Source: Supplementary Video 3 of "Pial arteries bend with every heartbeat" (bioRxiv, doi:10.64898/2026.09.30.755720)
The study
The authors image blood vessels on the cortical surface of awake, head-fixed wild-type C57BL/6JRj mice through a chronic cranial window, and measure how vessel walls move over the heartbeat.

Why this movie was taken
It is the control for a motion-magnified movie of the averaged heartbeat. Wide-field fluorescence of FITC-dextran in the blood (bright = vessel lumen) was recorded at about 100 frames per second for 310 s, and thousands of beats were folded onto one cycle of 25 phase bins. Here each beat was given a random shift around the cycle before averaging, which destroys the timing between beats. Whole-field movement and the glow around vessels were removed. Left: original; right: the same cycle after phase-based motion magnification, applied only in a narrow ring around segmented vessels. Below: a trace labelled as the same beats with timing destroyed, with a phase cursor. One 87.4 ms beat is shown in 1.00 s (11x slowed) and looped 10 times. Scale bar 200 µm. Arteries and veins are not labelled in the frames.

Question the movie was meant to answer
When heartbeat timing is scrambled, does the same magnification show any movement of the vessel walls, and if so where?

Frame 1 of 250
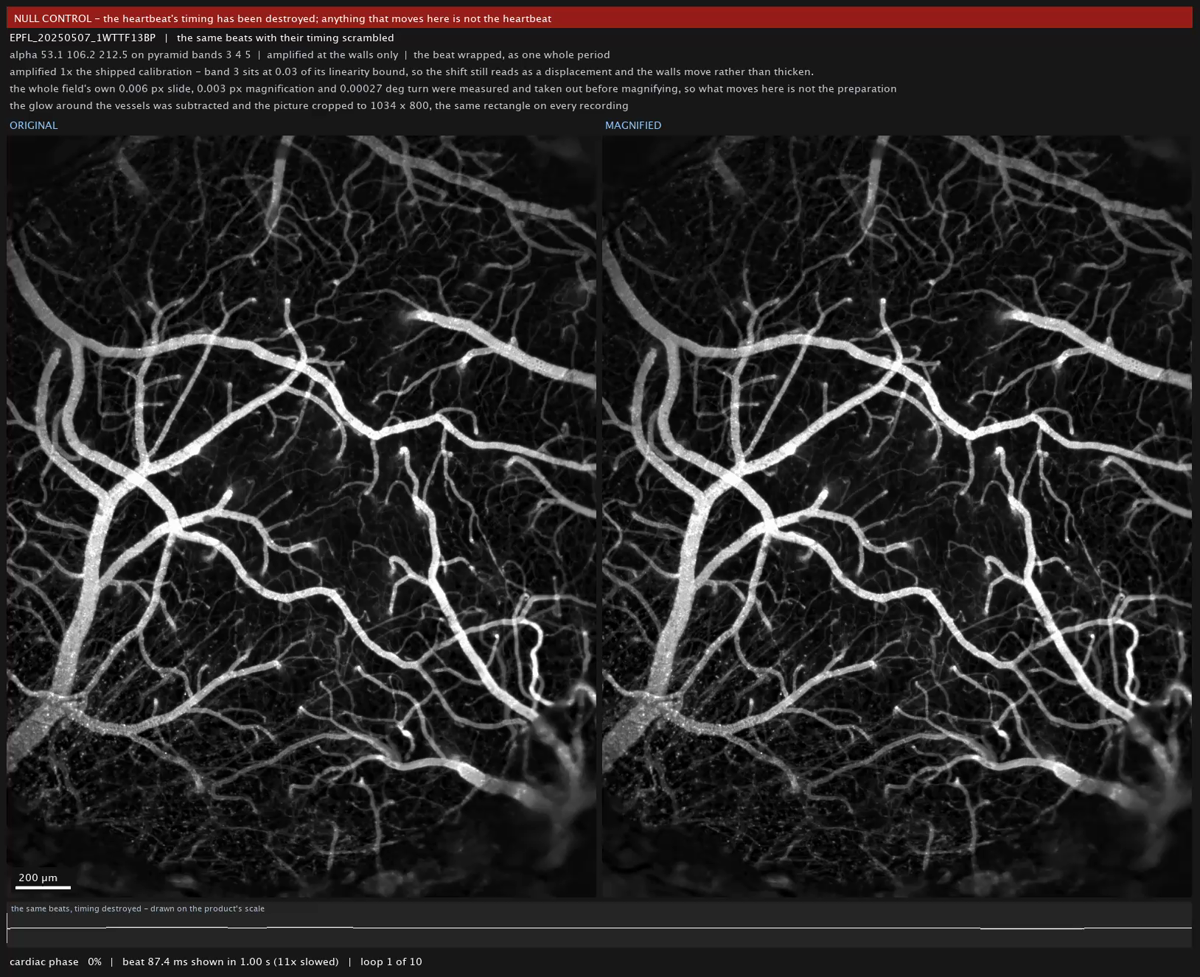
The system is the pial network on an awake mouse's cortex: arteries that spread blood over the surface and veins that collect it, linked through the tissue by penetrating vessels and capillaries. FITC-dextran stays in the plasma, so the frame shows lumens, and the walls are inferred from their edges. Wide trunks split into finer branches, and several branches end abruptly in bright tips, probably where they dive into or rise out of the cortex. Branching alone does not securely separate arteries from veins here.

Each heartbeat sends a pressure wave down the arterial tree. In other work, pial arteries widen quickly in systole and narrow slowly in diastole (PMC6242982), limited by elastic and smooth-muscle walls, while veins usually pulse less. A pressure wave could also make a curved artery sway sideways. An 87.4 ms beat means about 690 beats per minute, plausible for an awake mouse, so 310 s holds roughly 3,500 beats.

Giving each beat a random phase should nearly cancel any wall motion locked to the heart. The vessels still pulsed during recording; only their shared timing is lost. Wall motion surviving magnification would therefore point to noise, processing, or a remnant of the heartbeat that a finite number of beats fails to cancel.

At phase 0%, the network is well filled, the original and magnified lumens look alike, and the scrambled trace is nearly flat. One frame gives the starting geometry but cannot show whether walls move.

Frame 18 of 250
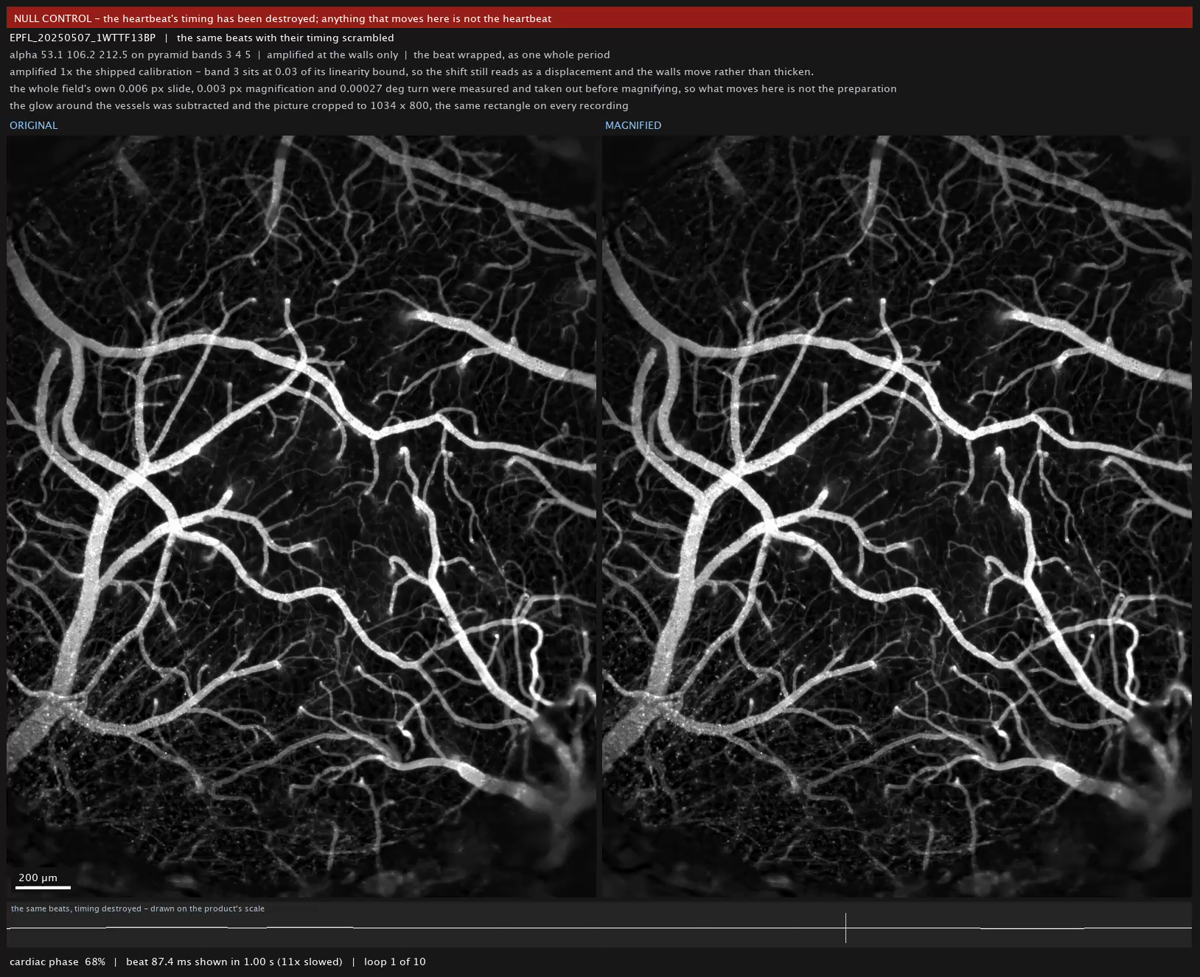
The pial vessels show no wall movement that the eye can follow between phase 0% and 68%, about 59 ms of the averaged beat. In the correctly timed movie of the same recording, this span holds the whole rise of the pulse, which peaks at 44%, and about the first quarter of its fall. Here the trunks, branch points and finer branches keep their calibre and course even with magnification, and the trace stays nearly flat.

The stillness is not total. After magnification, the curved limb beside the left trunk drifts sideways one way early in the cycle and back the other way by 68%, an apparent swing of about 1 to 2 µm, less than one camera pixel. The arching vessel and the tortuous vessel crossing the centre shift less, and the left trunk hardly at all. The vessels that drift are those that sway strongly when timing is intact, so they are most likely arteries.

The arteries were almost certainly still pulsing in the mouse. With random shifts, a cardiac signal from about 3,500 beats should shrink to roughly 1/√3,500, or 2%, of its aligned size, and the drift is about 2 to 3% of the correctly timed motion. It is therefore probably uncancelled heartbeat rather than motion invented by magnification.

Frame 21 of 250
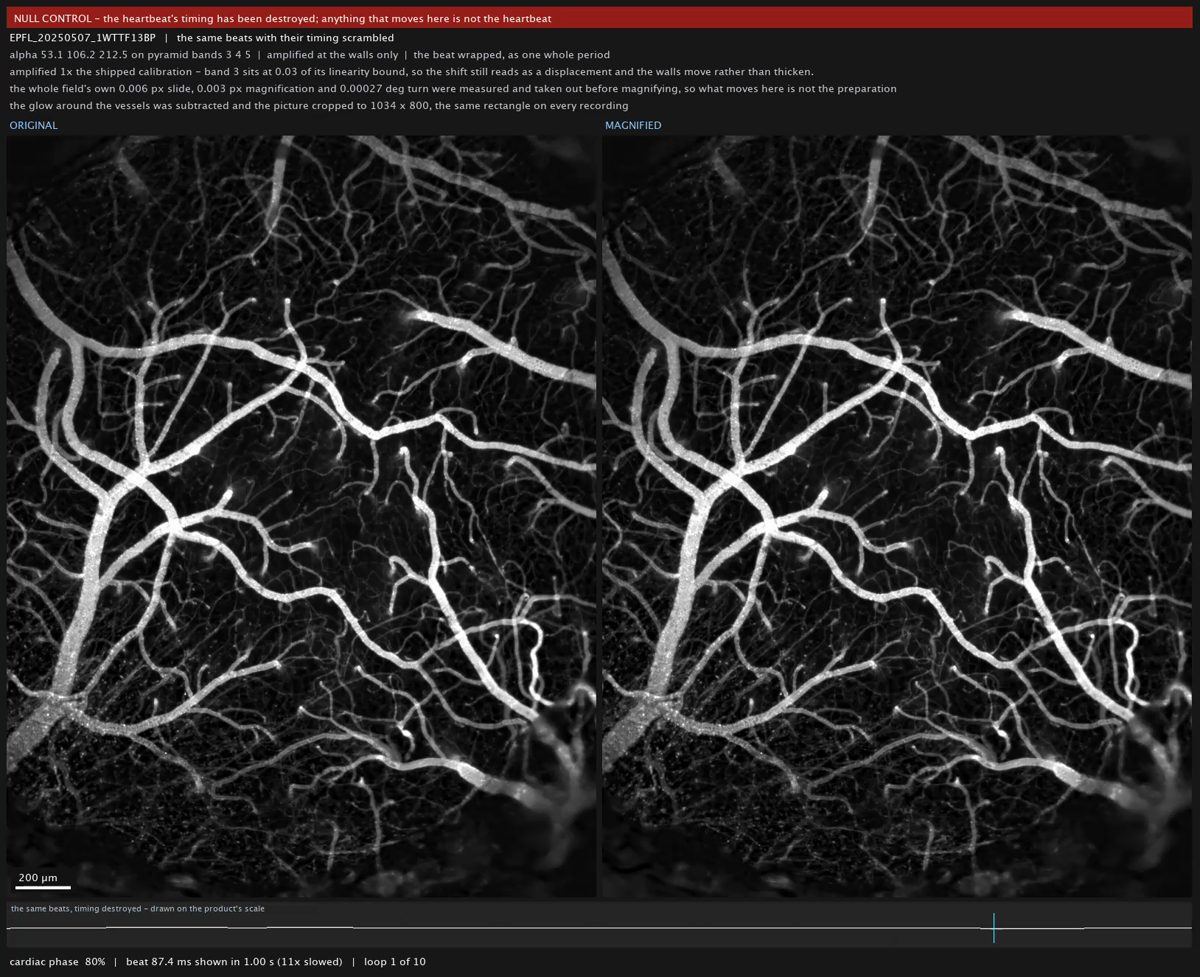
The pial vessels still show no visible wall movement from phase 68% to 80%, about 10 ms of the averaged beat. The large trunks, the crossings and the fine side branches keep their calibre and course in the magnified view, and the trace stays close to flat. The faint drift of the limb beside the left trunk reaches its far extreme near 76% and turns, so little net displacement accrues here.

In the correctly timed movie, the pulse is in mid-decline here, falling from about three quarters to half of its height as dropping pressure lets elastic walls settle back. No comparable recoil appears, as expected if scrambling mixes recoil from some beats with distension from others. This stretch adds only modest evidence, because 10 ms is roughly one camera frame at 100 frames per second, and the fall is gentler than the upstroke. The near stillness says nothing about how stiff the walls are.

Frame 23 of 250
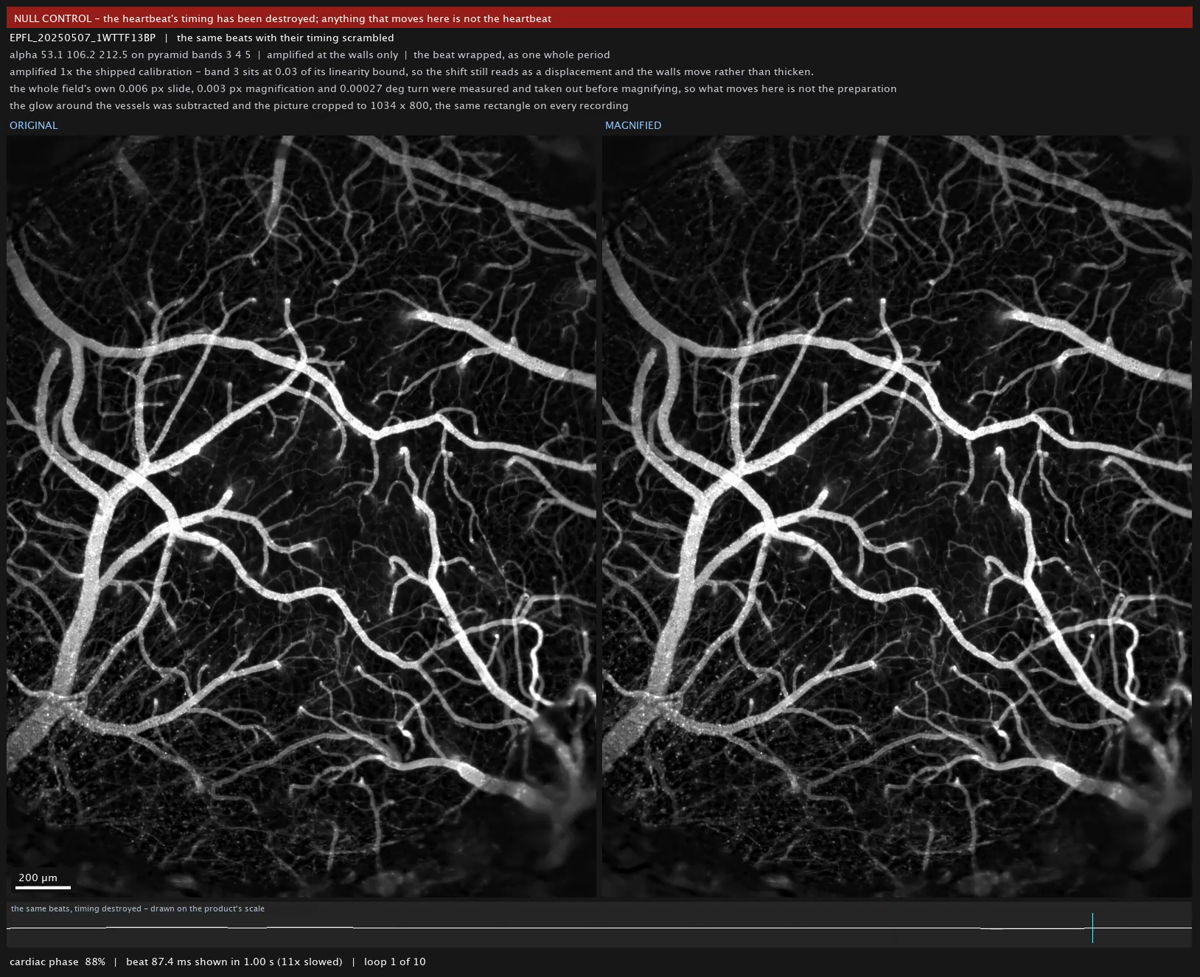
The pial vessels again show no visible wall movement from phase 80% to 88%, about 7 ms of the averaged beat. In the magnified view, the trunks, their crossings and the fine side branches keep the same calibre and course, and the trace stays almost flat. Below what the eye can follow, the curved limb beside the left trunk drifts back by about 0.7 µm after magnification, one of the quicker parts of its small remaining swing.

Because each beat was shifted at random, 88% no longer marks late diastole: it pools arteries caught at every stage of distension and recoil. The phases differ only by the small part of the pulse that failed to cancel.

The brain itself is another possible source of motion, since in other work it shifts slightly with heartbeat, breathing and locomotion, carrying its vessels along. The frame reports only 0.006 px of whole-field slide, removed before magnification, so little shared tissue motion probably survived the averaging anyway. A shared slide would move every vessel, whereas the drift is confined mainly to a few. The return to phase 0% has yet to be seen.

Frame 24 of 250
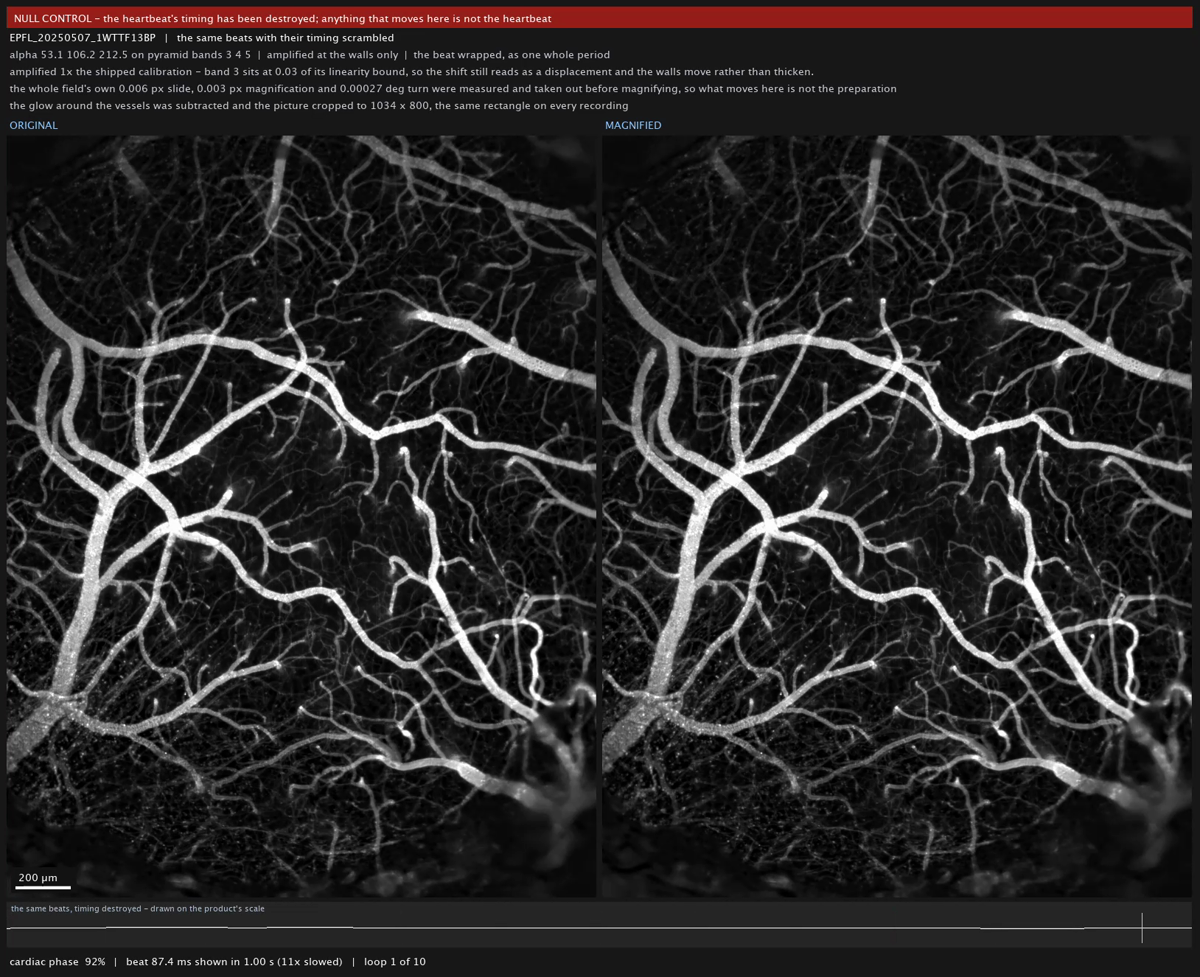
The pial vessels show no visible wall movement from phase 88% to 92%, about 3.5 ms of the averaged beat. In the magnified view the wide trunks, their crossings and the bright-tipped branches keep the same calibre and course, and the trace stays nearly flat. The limb beside the left trunk continues its faint return, by only about 0.3 µm after magnification, far too little to see.

Where and when motion occurs matters, because noise need not act on all vessels alike, whereas a real pressure pulse should reach the arteries almost together. The field is about 2 mm wide, and at an arterial wave speed of around 1 m/s (a rough guess for vessels this small) the pulse would cross it in about 2 ms, less than one phase bin. No shared pulse or isolated twitch is visible here. One bin adds little evidence, though, and the step back to phase 0% is still unseen.

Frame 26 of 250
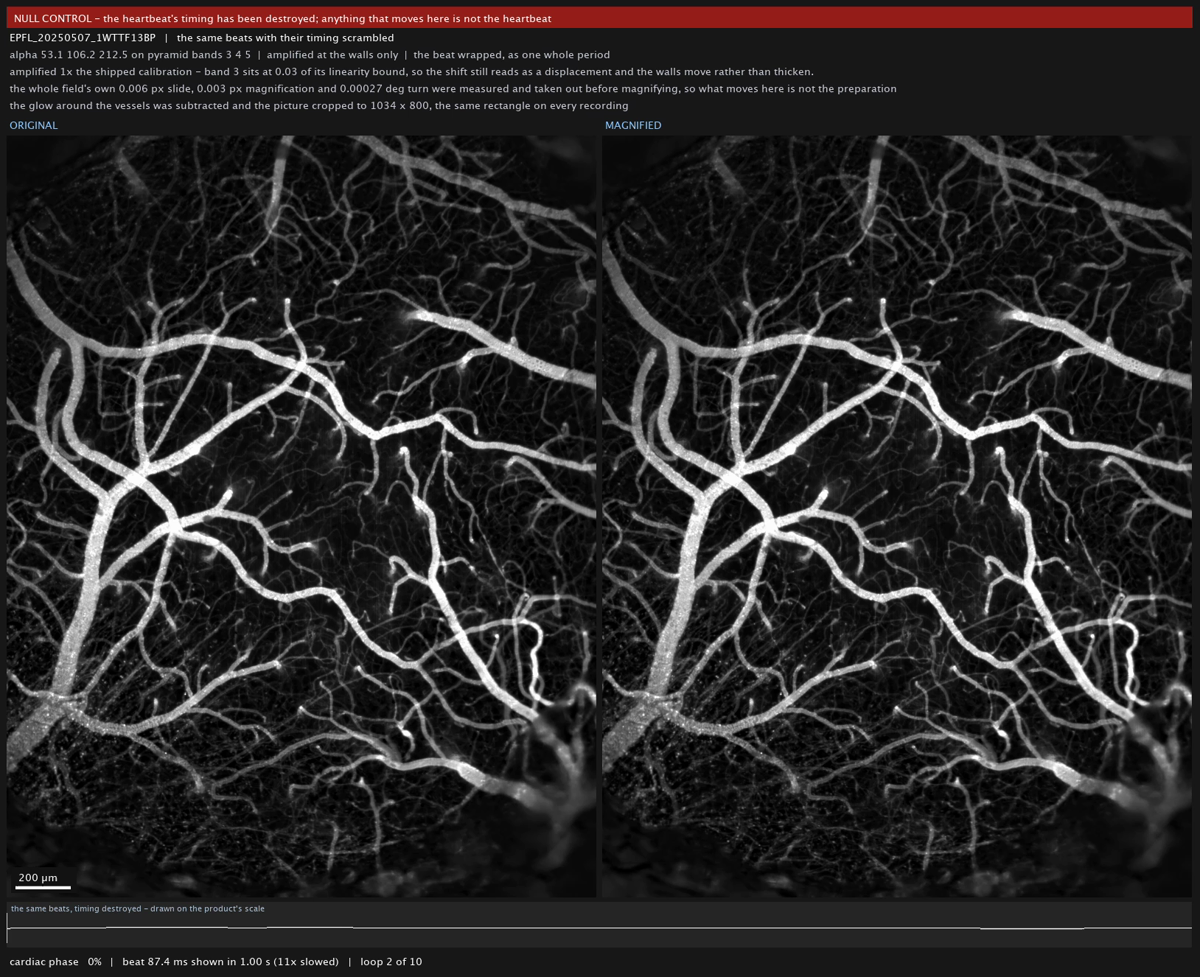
The pial vessels pass from phase 92% back to 0% with no visible wall movement, which completes one scrambled beat. In the magnified view the wide trunks, their crossings and the bright-tipped branches keep the same calibre and course through 96% and across the restart, with no jump.

The smooth join is weak evidence about the vessels, because the cycle was wrapped as one whole period before magnification. The trace is more useful: it is labelled as drawn on the "product's scale", probably that of the correctly timed movie. If so, its excursion is no more than about 4% of the correctly timed trace, so little rhythmic signal survives.

So far, the same beats, once their shared timing is lost, give no visible distension or recoil, only a sub-pixel drift of the probable arteries. The large wall motion in the correctly timed movie would therefore be hard to blame on magnification alone, though motion artefacts locked to the heartbeat would also cancel here. The remaining loops replay this averaged beat, so they add no independent beats.

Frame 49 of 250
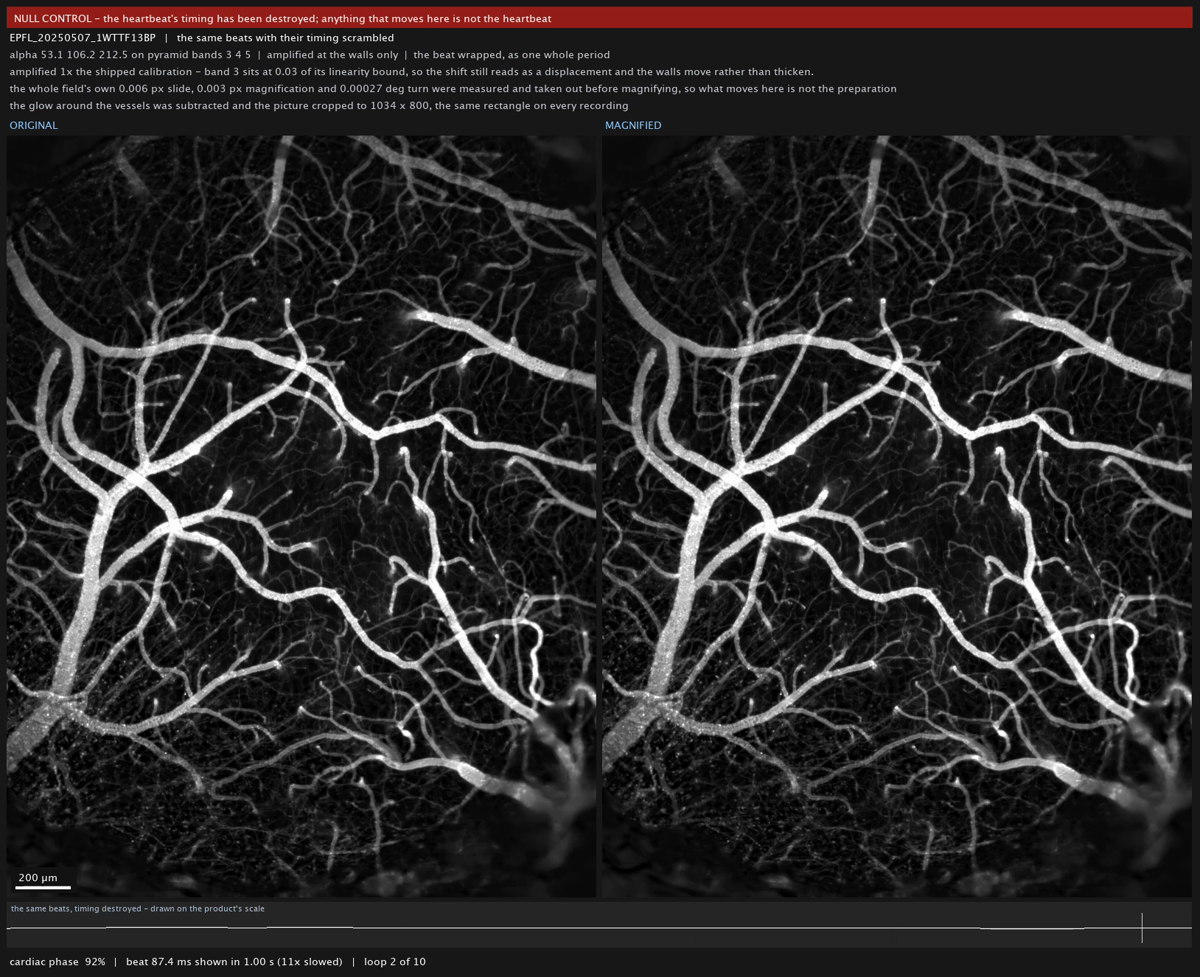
The pial vessels hold still to the eye again from phase 0% to 92% of the second loop, with no visible distension or recoil in the magnified view at any point in the span. The wide trunks, the crossings and the bright-tipped branches keep their calibre and course, and the trace stays nearly flat. The limb beside the left trunk repeats its faint sideways swing, near 2 µm after magnification. This is the same averaged beat replayed, so it confirms the earlier reading without adding any new beats.

A rough estimate shows why arteries that were still pulsing can look motionless here. In the correctly timed movie, before magnification, arterial segments sway sideways by about 1 to 3 µm over the beat. Scrambling about 3,500 beats should leave roughly 15 to 50 nm. The stated amplification factors of 53 to 212 apply to separate bands of spatial detail; judged from where magnification leaves walls countable, the net gain is nearer 20 to 30, which gives about 0.3 to 1.5 µm, close to the drift seen and under one camera pixel. The stillness therefore reflects cancelled timing and does not show that the walls are rigid.

